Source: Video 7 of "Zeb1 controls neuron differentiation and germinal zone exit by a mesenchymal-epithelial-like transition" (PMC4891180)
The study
The authors raise or lower Zeb1 in granule neuron progenitors and granule neurons from the mouse cerebellum and test what this does to differentiation, cell shape and migration. They also add single candidate genes to cells made to over-express Zeb1.

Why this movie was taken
It belongs to a set comparing control cells, cells over-expressing Zeb1, and cells over-expressing Zeb1 plus one further gene. Here the further gene is Chl1, a cell adhesion molecule. The cells were purified from postnatal day 7 cerebella, given the DNA by nucleofection and plated as a dissociated culture. Centrin2-Venus (green) marks the centrosome and is also used in the paper as a cytoplasmic marker; H2B-mCherry (red) marks nuclei. Single field, spinning disk confocal. The caption mentions a time stamp and a 10 µm scale bar, but neither is visible in the two frames checked; the frame interval is not stated.

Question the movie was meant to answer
What shape do cells expressing both Zeb1 and Chl1 have, do they move and how, and where is the centrosome relative to the nucleus?

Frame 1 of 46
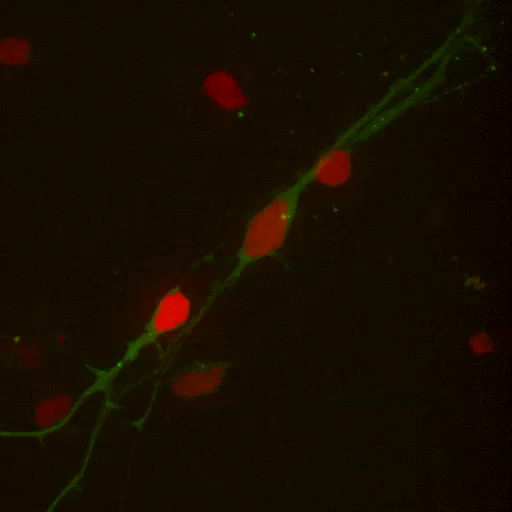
Granule neurons arise from progenitors in the outer layer of the cerebellum. As they differentiate, they extend processes, gain adhesion and migrate inward. In migrating granule neurons, the centrosome typically advances into the leading process and the nucleus follows, pulled by actomyosin and microtubule motors. Zeb1, a transcription factor best known for repressing epithelial polarity and adhesion genes, is forced on here, which should hold cells in a progenitor-like state. Adding Chl1, an L1-family adhesion molecule, tests whether one adhesion gene can restore neuronal shape and movement despite Zeb1.

At the start, the labelled cells are already polarised. The central cell is a bipolar spindle, its elongated nucleus filling the soma between two tapering processes, and a Centrin2-Venus spot, probably the centrosome, sits at the upper end of the nucleus, near the base of the thicker process. Its neighbour below sends out a stout process that swells and branches; a Venus spot lies in that process well ahead of the H2B-mCherry-marked nucleus. If this is its centrosome, the arrangement matches a cell poised for nuclear movement, though one frame cannot show motion. Cytoplasmic Venus also reveals long, bundled processes beyond the rounder nucleus above, whose ownership is unclear. Several nuclei show little Venus, so their shapes cannot be judged.

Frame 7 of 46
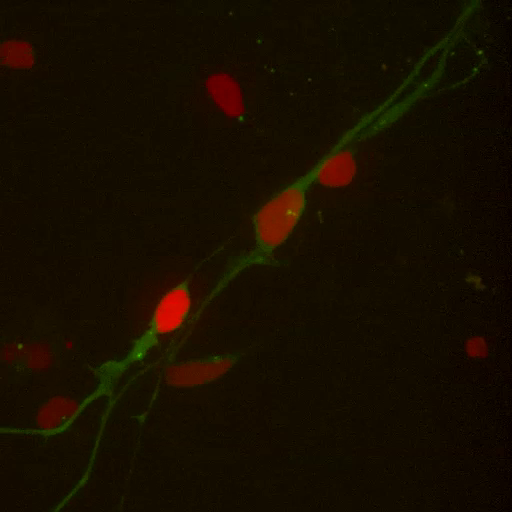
The central cell is translocating its soma into the thicker process, so Zeb1 plus Chl1 has not left it immobile. Its nucleus advances by roughly a third of its length toward the rounder neighbour, more than the slight shifts of most other nuclei. Its Centrin2-Venus spots, probably the centrosome, advance less and now overlie the nucleus rather than marking its front. The nucleus is therefore catching up with the centrosome, consistent with the alternating steps known in migrating granule neurons. Behind it, the trailing process stays attached and its base draws out into a spread sheet with a side spike, suggesting rear adhesions under tension.

The fainter cell beside it turns back. Its nucleus first slides about a third of its length away from its tapered Venus-labelled tip, then reverses and regains that distance while lengthening by nearly a third. Its Venus spot starts just ahead of the nuclear middle and shifts toward the front as the cell reverses, as if the presumed centrosome moves up before the soma follows.

The lower neighbour does not bear out my "poised" reading so far: its nucleus narrows but stays put, while the brightest Venus spot in its process shifts back and forth and now lies nearer the nucleus. It may not be the same spot each time.

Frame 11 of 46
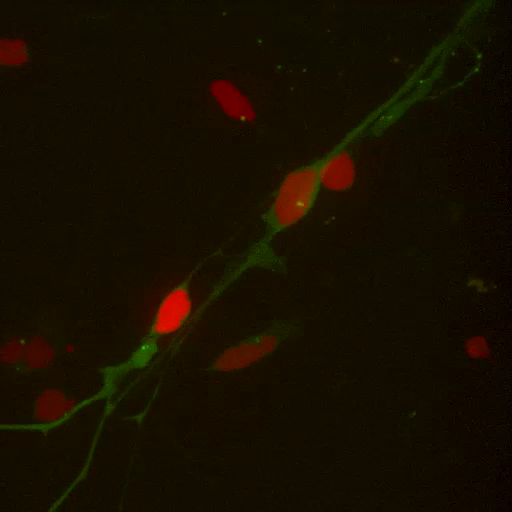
Two cells are now clearly translocating, with different centrosome behaviour. The fainter cell moves fastest: its nucleus glides steadily for nearly three-quarters of its length, behind a faint, broad front and with a narrowing tail. Its Venus spot, probably the centrosome, keeps pace beside the nucleus, just ahead of its middle, suggesting that the soma and centrosome are carried together.

The central cell's nucleus covers a bit under half its length, speeding up at the end, and comes up against the rounder neighbour. Its Venus spots move only about half as far and slip just behind the nuclear midpoint. My "alternating steps" reading is therefore unsupported so far; actomyosin pushing from behind or pulling from ahead could move the nucleus past the centrosome. The spread sheet stays put while its link to the soma narrows, as expected if rear adhesions, perhaps Chl1-assisted, release slowly.

The upper isolated nucleus elongates over the nearly stationary Venus spot that had sat just ahead of its tip. The lower neighbour's nucleus stays in place as its Venus-rich swelling gathers closer.

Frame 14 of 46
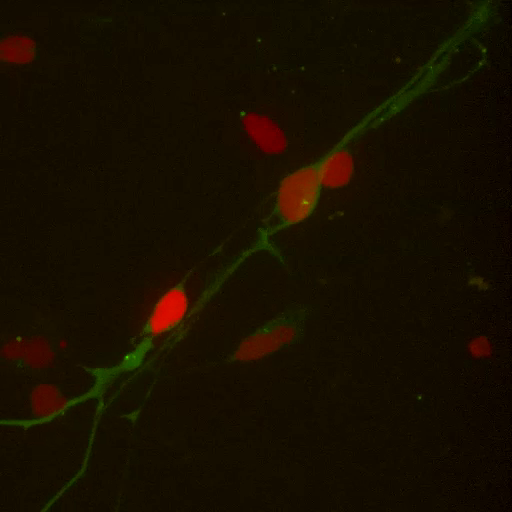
The upper isolated cell's nucleus now moves fastest, gliding nearly one nuclear length toward the central cell. It passes completely over its Venus spot, which stays fixed and ends up behind it. If that spot is the centrosome, the nucleus has overtaken it; but an immobile spot, with no visible cytoplasm linking the two, could equally be debris on the substrate.

The central cell stalls beside its rounder neighbour: its nucleus shortens and widens, with its Venus spots still behind the midpoint. Its rear now gives way, as the sheet collapses to a narrow node drawn toward the soma while the side spike remains. Adhesions probably release, and contraction gathers the slack, without yet moving the nucleus onward.

The fainter cell advances another third of a nuclear length, trailing a finer tail. Its spot lags slightly toward the nuclear middle, weakening my idea that the two move together. In the lower neighbour, the Venus-rich swelling stretches and its spots move away from a nearly stationary nucleus, mostly late, reversing their earlier approach.

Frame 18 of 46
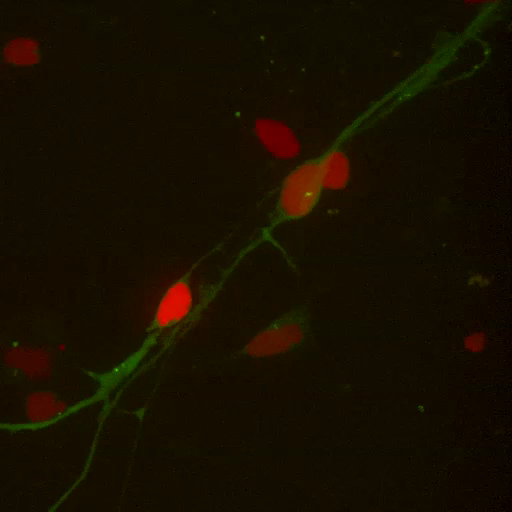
The cells now slow, and nuclei and centrosomes behave differently from cell to cell. The central cell creeps forward by about a tenth of a nuclear length, its front tapering over the rounder neighbour. Its Venus spots keep pace, still just behind the nuclear midpoint, so the nucleus gains no further lead. Its trailing process thins while the side spike lengthens by about half, so the rear is still protruding, not just retracting.

The lower neighbour separates its nucleus from its presumed centrosome. The Venus-rich swelling draws out toward the branch point, carrying a pair of spots about half a nuclear length further ahead, while the nucleus shifts about a fifth of its length the other way, mostly late. In migrating granule neurons, the base of the leading process fills with the centrosome and Golgi before the nucleus follows (PMC4289176). This therefore fits my "poised" reading, if the spots belong to this cell, as the unbroken Venus from its nuclear rim to the swelling suggests. The nucleus has not followed.

The upper isolated nucleus slows and leaves its fixed spot behind across a clear gap, making debris or an abandoned fragment likelier than a centrosome. The fainter cell also slows, its spot moving with the nucleus.

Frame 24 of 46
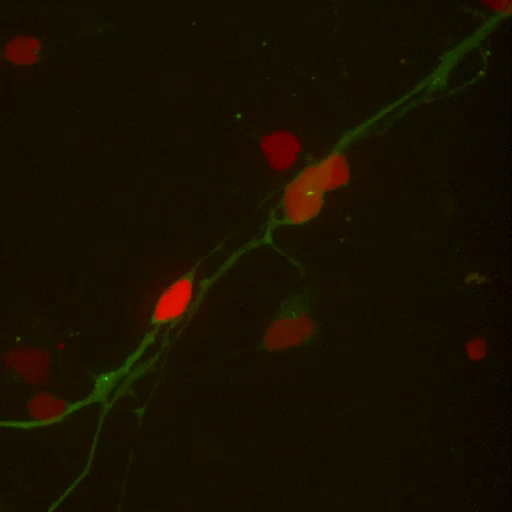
The labelled cells are reshaping and turning more than travelling. The central cell's soma remains stalled beside its rounder neighbour: the nucleus barely shifts, and its Venus spots stay put, now close to the nuclear midpoint. Its rear attachment opens into a small loop of fine strands, probably as cytoplasm retracts between remaining adhesions, yet this does not advance the nucleus.

The fainter cell is the clearest mover, its nucleus gliding about a third of its length while becoming shorter and broader. Its cytoplasm swings toward the central cell's side spike, and the Venus spot travels with it to that side of the nucleus, suggesting the cell is reorienting with its presumed centrosome.

In the lower neighbour, the Venus-rich swelling compacts at the branch point and its spots recede further, extending their separation from the nucleus. The upper isolated nucleus rounds up while edging along, consistent with reduced tension. In the distal bundle, a second Venus-rich swelling gathers and moves outward by about half a nuclear length, carrying a close group of Venus spots. It resembles a process filling with cytoplasm and centrosome ahead of a soma, perhaps the rounder neighbour's, but its owner cannot be traced.

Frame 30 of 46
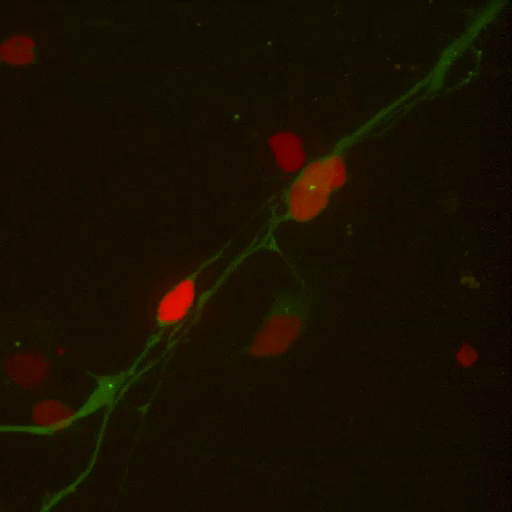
The central cell begins to creep again rather than remaining fully stalled. Its nucleus draws out into a longer oval and covers more of the rounder neighbour's nucleus, while the Venus spots advance with it by roughly a tenth of a nuclear length and stay near its middle, so neither clearly leads. Behind it, the small loop loosens, the node becomes triangular and the side spike thins toward the fainter cell, suggesting that rear adhesions still hold under tension.

The fainter cell changes most: its nucleus glides about a quarter of its length and becomes pointed away from the Venus-rich cytoplasm. Its presumed centrosome follows only partly and now stands clear of the nucleus. The nucleus is moving away from it, so my "reorienting" idea gains no support as directed migration.

The lower neighbour's nucleus barely moves. Its spots advance until they lie nearly two and a half nuclear lengths away, then rebound to about two, so the presumed centrosome shuttles within the process. The swelling broadens into a soma-like triangle as the connecting process thins. Venus still runs unbroken back to this cell's nuclear rim, so the swelling is probably its own cytoplasm displaced ahead of the nucleus. The upper isolated nucleus re-elongates and edges up to the central cell.

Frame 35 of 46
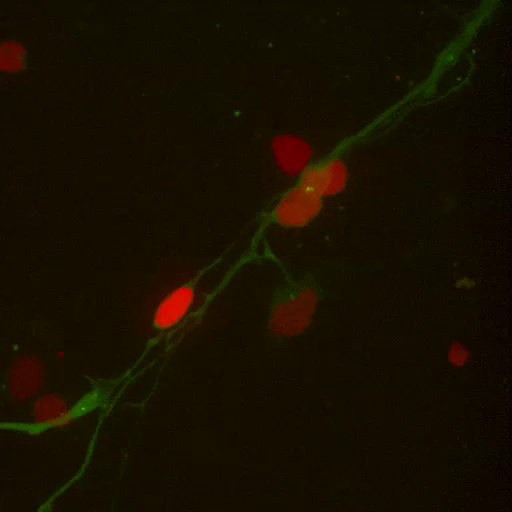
The fainter cell reverses direction, and this time its nucleus follows its presumed centrosome. The nucleus glides steadily by nearly half its length toward the Venus-rich cytoplasm, while the Venus spot moves less, so the nucleus closes the gap and meets it. This revives my "reorienting" idea and resembles nuclear catch-up in migrating granule neurons. The central cell's side spike thickens toward this cell, but contact is unproven.

The central cell loses its creep. Its nucleus draws partly back from the rounder neighbour, and from mid-interval it pinches into two lobes with a larger rear lobe. The Venus spots sit at the waist. Local cortical contraction or crowding could deform the nucleus this way; division is not shown. Behind it, the node reopens into a small arch of strands.

The lower neighbour drives its Venus-rich swelling and spots further ahead, by more than half a nuclear length, to almost three lengths from a nearly stationary nucleus. The swelling narrows as it passes the branch point, leaving a thin, spiky sheet there, and approaches a dimmer nucleus lying beside the process. That nucleus does not move and has faint Venus spots of its own at its edge, so the bright pair is unlikely to be its centrosome. Forward transport of cytoplasm and centrosome without the nucleus fits an exaggerated first step of nuclear translocation.

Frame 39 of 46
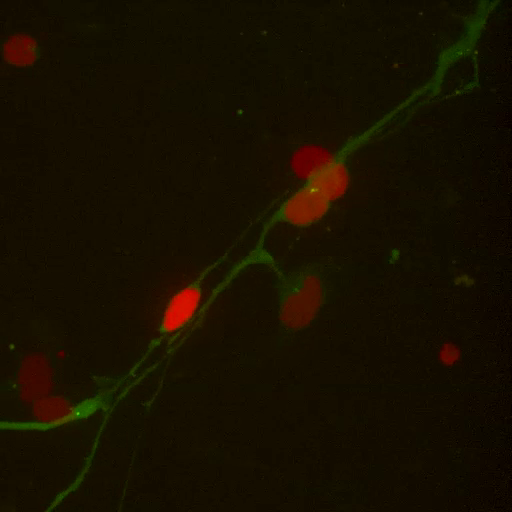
The central cell creeps forward again, still without separating its nucleus from its presumed centrosome. Its nucleus regains about a tenth of its length and covers more of the rounder neighbour, while the Venus spots advance slightly less and stay at the waist. The two-lobed shape persists without the lobes separating, favouring sustained constriction or crowding over division. Its rear arch closes into a solid node late in the interval and the trailing process smooths, probably as cytoplasm fills or contracts between remaining adhesions.

The upper isolated nucleus moves farthest, gliding about half its length onto the central cell's front. Contact may now be guiding it, but overlap does not prove adhesion.

The fainter cell's nucleus advances about a quarter of its length, mostly late, and its Venus spot keeps pace on its flank, just ahead of the nuclear middle. Having closed the gap, nucleus and presumed centrosome now travel together.

In the lower neighbour, the brightest spot runs out of the front of the swelling to more than three nuclear lengths from its nucleus, beside the dimmer nucleus, then falls back into the swelling. Its own nucleus shifts only slightly and does not follow, so the presumed centrosome is moving within the process independently of the nucleus.

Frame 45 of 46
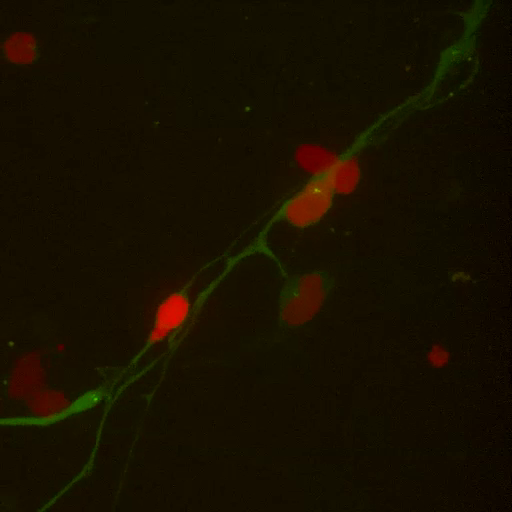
The central cell's soma remains nearly stalled while its rounder neighbour slides off it. As the two nuclei separate, the central nucleus becomes a broad rear body tapering forward, with its Venus spots at the front of the broad part. Some of the "two lobes" I described was therefore nuclear overlap, which further weakens constriction or division. Behind it, the node thins into a Y-shaped junction and the side spike stays drawn to the fainter cell's edge, as expected under tension; the fainter cell's catch-up has stopped.

The sharpest change is in the lower neighbour, the most strongly H2B-mCherry-labelled cell, whose nucleus at last moves toward its swelling. The nuclear rear first draws in by about a quarter of its length while the front hardly moves, so the nucleus shortens and rounds. Then its front abruptly squeezes a small lobe into the process. This order suggests contraction or pushing from behind against a narrow entry, with local pulling possibly adding at the end.

Ahead of it, the swelling and its spots fall back toward the branch point, so the presumed centrosome and nucleus approach each other from both sides. The centrosome is still more than two nuclear lengths ahead, the order expected before nuclear translocation.

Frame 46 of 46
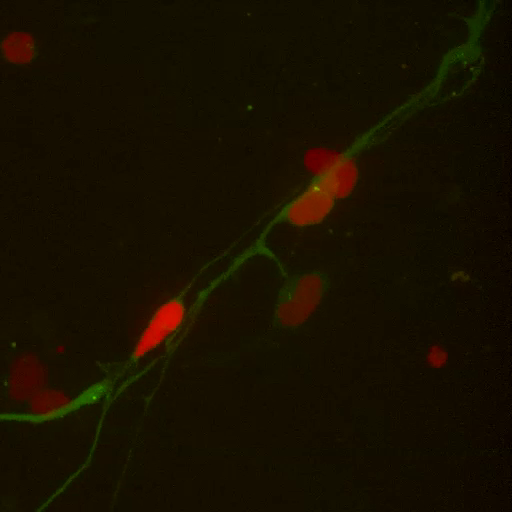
The lower neighbour, the strongly H2B-mCherry-labelled cell, is driving its nucleus through a narrow entry into its process. Last note's small lobe has become the tip of a long teardrop, as the constriction smooths out into a taper. The tip advances by over a third of the nucleus's earlier length, while the rear follows only about a third as far. This stretching favours pulling from ahead, probably by microtubule motors or actomyosin, although rear contraction could assist. The Venus spots near the branch point barely move, so the nuclear tip closes over a quarter of the gap to them. The nucleus is entering the very process that leads to the swelling, which strengthens the case that the spots are its centrosome and that this is the nuclear step after the centrosome has gone ahead.

The central cell stays put, its Venus spots still at the front of the broad nuclear region, while both neighbouring nuclei press closer, partly reversing their separation.

In this field, Zeb1-plus-Chl1 cells can be bipolar and motile, but their movement is intermittent and reversible. One cell moves its presumed centrosome far ahead before its nucleus enters the process, whereas the central cell's nucleus passed its own. Chl1's contribution cannot be judged without the comparison movies.

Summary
Granule neurons move by drawing the centrosome into a swollen leading process, bringing the nucleus after it with actomyosin and microtubule motors (PMC4289176), then releasing the rear. In this field the Zeb1-plus-Chl1 cells used these parts intermittently (times are frame numbers; the interval is unstated). From frames 1 to 14 the central bipolar cell translocated its nucleus by about three-quarters of its length, passing its presumed centrosome, then largely stalled beside a rounder neighbour. Its rear attachment kept remodelling without renewed travel. The fainter cell went furthest: it backed up and reversed by frame 7, ended about two nuclear lengths away, turned again after frame 18 and slowed by frame 45. A nucleus with little Venus glided up to the central cell by frame 39.

The strongly H2B-mCherry-labelled cell gave the clearest sequence. Its Venus-rich swelling and paired spots moved away from the nucleus from frame 11 and were about three nuclear lengths ahead by frame 38, then came partly back. At frames 45–46 its nucleus squeezed into the process leading to them.

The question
The movie answers partly. Where Venus reveals shape, cells are bipolar with long, sometimes branched processes (frames 1, 24, 46); the fainter cell is broader, with a short front. Several cells move, in bursts with stalls and turns. The presumed centrosome has no single place. In the strongly labelled cell it lies well ahead in the process before the nucleus enters (frames 18–46). In the central cell it is ahead at frame 1, just behind the nuclear midpoint at 14 and forward of the broad nuclear body at 46. In the fainter cell it stays beside the nucleus apart from a brief separation around frame 30. In the companion fields, control cells carry long thin processes, while cells with Zeb1 alone are mostly broad, with short ruffling protrusions and spots over the soma. This field looks nearer the control, as a rescue by Chl1 would predict, but one field each, with expression invisible per cell, cannot establish it.

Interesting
1. The strongly labelled cell sends its centrosome-like pair far ahead, shuttling back and forth, before its nucleus enters the process (frames 11, 24, 38, 46). A second swelling with grouped spots moves outward along the distal bundle by more than a nuclear length (frames 14–30), owner unknown. Nuclear entry may be the limiting step. Confidence: high for movement, moderate for ownership in the first cell. Sparse membrane labelling, γ-tubulin staining and longer imaging would test it.

2. The central cell's nucleus moves in a burst and stalls, while its spots later shift forward relative to it (frames 1, 14, 24, 46). Nuclear and centrosomal movement may be driven separately. Confidence: moderate, from one cell. Tracking many cells while inhibiting myosin II or dynein would test it.

3. A little-labelled nucleus converges on the central cell and its rounder neighbour, and all three remain clustered (frames 1, 24, 39, 46). Adhesion, perhaps through Chl1, could capture arriving cells and halt them; a shared process or chance could also explain it. Confidence: low. Comparing contact duration with and without Chl1, or mixing expressing and non-expressing cells, would test this.

